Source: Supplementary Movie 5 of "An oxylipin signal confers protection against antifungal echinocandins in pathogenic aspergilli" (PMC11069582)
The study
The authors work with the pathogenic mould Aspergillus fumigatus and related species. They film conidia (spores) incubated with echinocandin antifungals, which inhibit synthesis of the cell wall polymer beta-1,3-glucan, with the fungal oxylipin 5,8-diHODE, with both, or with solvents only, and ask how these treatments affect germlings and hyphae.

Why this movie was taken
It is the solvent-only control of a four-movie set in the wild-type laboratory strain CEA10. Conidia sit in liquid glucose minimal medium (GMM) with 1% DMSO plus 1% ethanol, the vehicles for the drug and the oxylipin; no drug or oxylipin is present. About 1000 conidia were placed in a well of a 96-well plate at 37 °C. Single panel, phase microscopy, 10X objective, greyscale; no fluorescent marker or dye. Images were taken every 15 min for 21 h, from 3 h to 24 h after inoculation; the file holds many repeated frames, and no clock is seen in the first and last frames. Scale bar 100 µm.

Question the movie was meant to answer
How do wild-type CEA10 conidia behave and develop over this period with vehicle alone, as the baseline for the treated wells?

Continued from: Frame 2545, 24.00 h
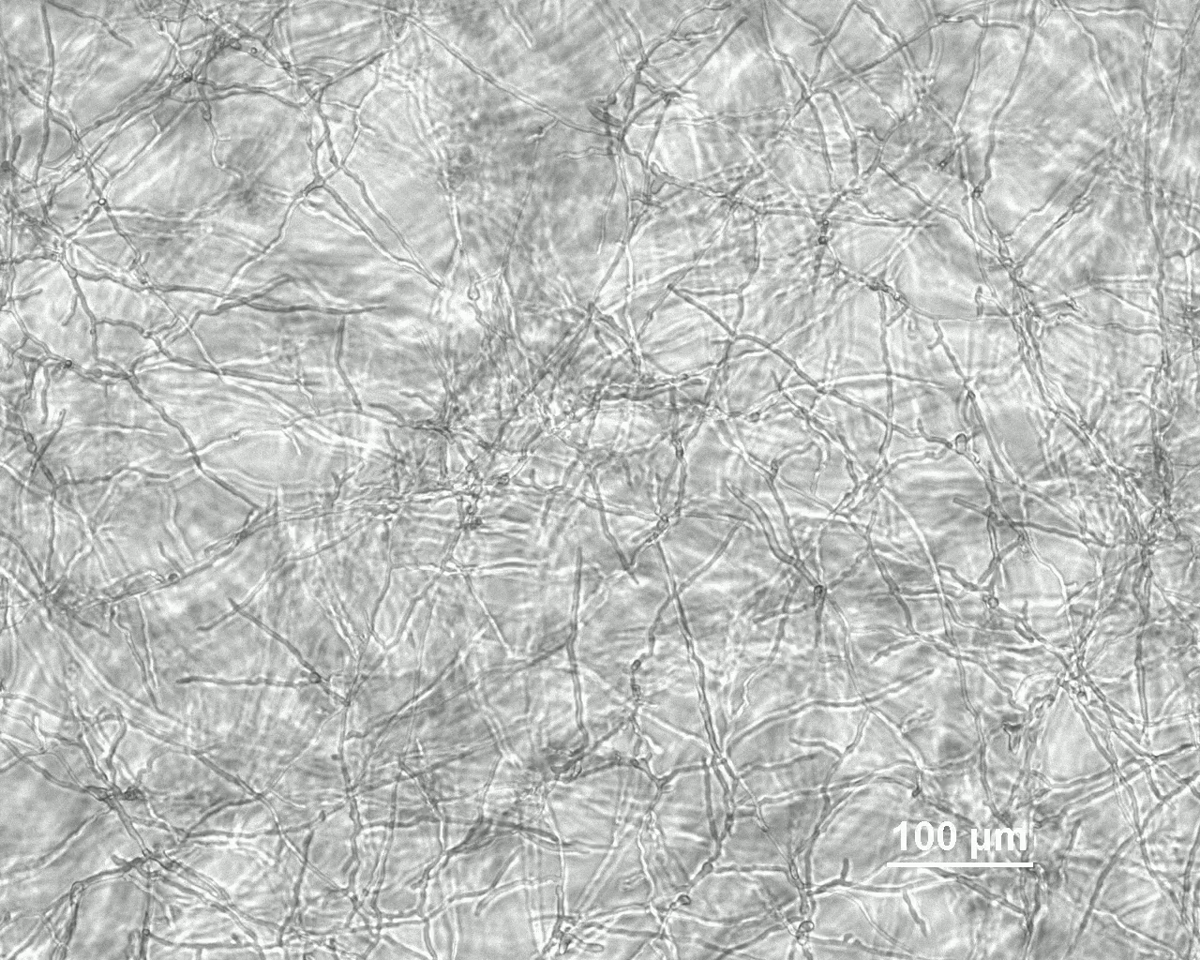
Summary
A conidium of *A. fumigatus* leaves dormancy, swells evenly, then focuses wall synthesis at one apex. The resulting hypha later adds new apices. Here about forty scattered, unpolarised conidia (3 h) swelled gradually, plainly by 4.5 h. The first spore elongated at about 6 h and the first germ tubes stood out at 6.5 to 7.5 h. Roughly 30 spores had a tube or bulge by 11.2 h, and nearly all by 13.9 h, so activation was staggered. Tips extended at about 5 to 12 µm/h at first, then at about 40 to 65 µm/h by 16.5 h, probably because longer hyphae supply more vesicles to each apex. Second tubes appeared from about 11 h, on roughly half of the germlings by 13.9 h, and lateral branches became widespread from 15.2 h. By 18.5 h the germlings overlapped as a mesh, partly floating. At about 21 h most followed tips slowed sharply within two or three exposures, and change in the blurred hyphae above fell in step. A few tips crept on. No swelling of hyphae, lysis or conidiophores was visible by 24 h.

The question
The movie answers it clearly for early development and partly for the later mycelium. With vehicle alone, CEA10 conidia swell, germinate out of step, elongate and branch freely into a mesh without visible bursting. The frames from 3 to 13.9 h show swelling and germination, 16.5 h shows extension and early branching, and 18.5 to 20.6 h shows mesh formation. After that, overlap and floating hyphae prevent branch counts, and the frames from about 21 h show mainly a plateau. Viability and septation cannot be judged. This is one field, without an untreated well, so it cannot show whether DMSO and ethanol alter growth. No oxylipin was added, but the species makes its own 5,8-diHODE (PMC7557911), so this is not an oxylipin-free baseline.

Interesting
Apices stop almost together while their hyphae stay intact. The two arms of the lower-left branched germling gain about 20 to 30 µm after 20.3 h, then hold from about 21.1 h. The pause is secure, its cause is not. Oxygen shortage is a good candidate: submerged CEA10 cultures in glucose minimal medium shift from respiration toward fermentation genes by 24 h (PMC12724364). In the companion vehicle movie, strain Af293 in another medium fills its field and quietens hours earlier, at about 16 to 17 h, which suits depletion better than a shared incubator event. Test by lowering inoculum, adding medium or oxygen, and imaging in depth.

The second germ tube often emerges opposite the first, after a delay of hours. The first apex may suppress others until enough vesicles are available. I am fairly sure of the pattern, less of the mechanism. Tagged polarity proteins and laser ablation of the first tip would test it.

Small, late spores often germinate after long delays, suggesting variable dormancy depth rather than death. Asynchrony persists across media and gene deletions in a related strain, cause unknown (PMC7825634). The delay is secure for spores followed throughout, though some arrived late. Single-spore tracking with a metabolic reporter, and sorting spores by size or age, could identify its source.

